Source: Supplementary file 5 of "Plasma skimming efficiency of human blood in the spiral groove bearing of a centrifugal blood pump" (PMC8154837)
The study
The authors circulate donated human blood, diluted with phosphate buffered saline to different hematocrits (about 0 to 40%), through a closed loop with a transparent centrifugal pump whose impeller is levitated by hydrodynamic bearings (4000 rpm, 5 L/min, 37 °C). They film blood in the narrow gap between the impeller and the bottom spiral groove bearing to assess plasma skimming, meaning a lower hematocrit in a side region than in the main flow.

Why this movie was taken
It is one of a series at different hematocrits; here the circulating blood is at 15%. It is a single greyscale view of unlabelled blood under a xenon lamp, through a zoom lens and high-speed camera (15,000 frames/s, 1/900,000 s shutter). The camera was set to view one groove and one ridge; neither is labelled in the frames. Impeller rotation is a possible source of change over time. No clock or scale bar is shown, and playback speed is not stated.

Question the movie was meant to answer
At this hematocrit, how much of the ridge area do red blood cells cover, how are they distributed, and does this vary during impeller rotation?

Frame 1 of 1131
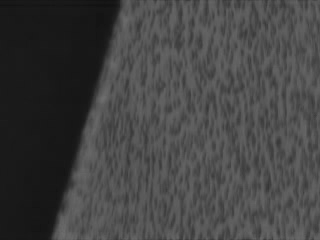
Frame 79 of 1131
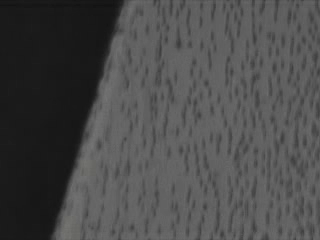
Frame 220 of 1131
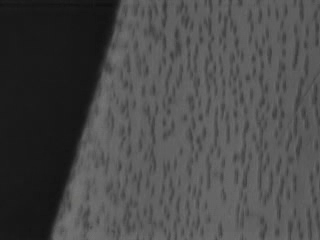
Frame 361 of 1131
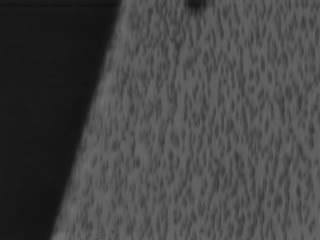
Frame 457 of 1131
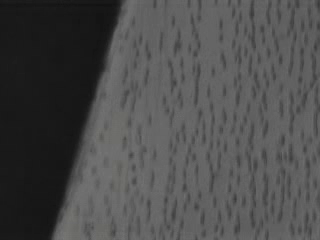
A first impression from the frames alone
Red cell supply is angle-locked with an uneven pattern of about six swings per turn, two of which nearly clear the ridge. Near-empty states recur at about 95/472/850 and 160/535/910, with a weaker thinning near 277/653/1027. Individual cell arrangements differ but cover repeats. The background does not mention any such modulation. A once-per-turn tilt combined with several repeated impeller features could make only some swings strong enough to exclude cells, suggesting a threshold in cell entry. A single time-averaged skimming value would hide this. Gap change is an untested alternative.

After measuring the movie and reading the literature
Red-cell cover repeats with each impeller turn
In all six movies the darkening of the bearing ridge by red cells rises and falls in the same uneven pattern on each of three turns of a six-vane impeller, and the paper already plots red-cell cover repeating every turn.

The cause of this pattern is untested: gap, pressure and speed were not varied or recorded, and there is no cell-free run. What is seen is clear. In the 15% movie, red cells over the ridge thin out and return in the same order on each of three turns. Cover repeats every 376 file frames (r 0.975), one turn once frame repetition is allowed for. With fixed marks removed, the deepest trough holds 61, 51 and 48 spots on the three turns, the second 113-123, the third 135-150, and the crest 401-407. The third clearing is thus close to the second. Cells differ from turn to turn, so it is not a loop.

Once-, twice- and six-per-turn components lead in 18 of 18 turns. The impeller has six vanes. A vane effect riding on tilt or runout is the simplest inference. The count of six is softer: a detector finds six troughs in only 6 of 18 turns and five in the other 12, including all three at 15%.

All five other movies repeat at the same period. Aligned brightness waveforms match the 15% one at r 0.943-0.992, above reversed (at most 0.763) and randomised (at most 0.919) fits. Counted cells follow the pattern at 10% and 15%. At 20% the count saturates and does not follow it (r 0.149), and at 25-35% it was not tried, so there the repeat is one of brightness, to which shading may add. The groove and the bright end of the ridge do vary a little with phase.

The threshold idea gains no support: cover takes intermediate values and the waveform keeps its shape. It is not refuted, since the signals compress, and at 10% the relation to the 15% waveform is curved. Gap change also stays open.

The paper already shows the result. Figure 3 plots occupancy against rotational phase, with near-zero dips repeating each turn, and the text says the variation is why means are used. Figures 2, 4 and 5 give only averages. My trace fits a coarse hand-digitised Figure 3 curve poorly, r 0.33-0.51; Figure 4 shows that runs differ, but the cause of the mismatch is unresolved. What remains beyond the paper is the harmonic split and its coincidence with vane number, which an engineer would expect. PMC11345322, the nearest other paper opened, does not discuss it in the passages read.

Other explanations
1) Gap change alone at constant local hematocrit (about 15%, inferred): optical density should then scale proportionally. Against: max/min is about 5.9 at 15% (0.217/0.037) and 1.8 at 35% (0.598/0.336). Not excluded, because saturation can hide this. 2) Threshold or all-or-none cell entry (about 8%): for, flattened troughs and a curved relation at 10% (quadratic term 2.379, slope 0.593); against, intermediate cover and a near-linear shape at 20-30%. Zero cells is a floor, which also gives flat troughs. 3) Lighting or impeller reflectance as sole cause: about 3% at 10-15%, where counted cells follow the pattern; it cannot be ruled out as a substantial part of the brightness waveform at 20-35%, where counts fail. 4) Loop or splice (<1%): cell arrangements differ between turns. 5) A fixed-time process matching one turn by chance (<2%): speed was constant, so strictly untested.

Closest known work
PMC8154837 (opened, the source paper) is nearest: same movies, same phase-resolved occupancy. Left as new: only the harmonic split, the coincidence of the 6th harmonic with the six vanes, and the cross-hematocrit match of waveform. PMC11345322 (passages opened): plasma skimming in another spiral groove pump at 2400-3000 rpm with the same occupancy method; flow direction averaged over 20 frames of a turn; passages read do not discuss phase-locked occupancy. PMC6589295 (search opening only): pulsatile flow and spiral-groove suspension force. PMC6083716 (search opening only): blade-passing frequency dominates centrifugal pump pressure spectra. Reference 17 (2016) was not found in the search, unread.

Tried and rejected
Loop: rejected. Lamp or shading as main cause: rejected at 10-15% by spot counts, not at 20-35%. Chance alignment of waveforms: rejected by reversed and phase-randomised fits. Threshold: no positive support, not refuted. Proportional gap effect: not matched, not excluded. Spot counting at 20%: failed by saturation (r 0.149, 6th harmonic 0.001). Local-contrast cover saturates near 0.3 above 15%. Matching to published Fig. 3: poor. A check returned nothing; rerun as a check.

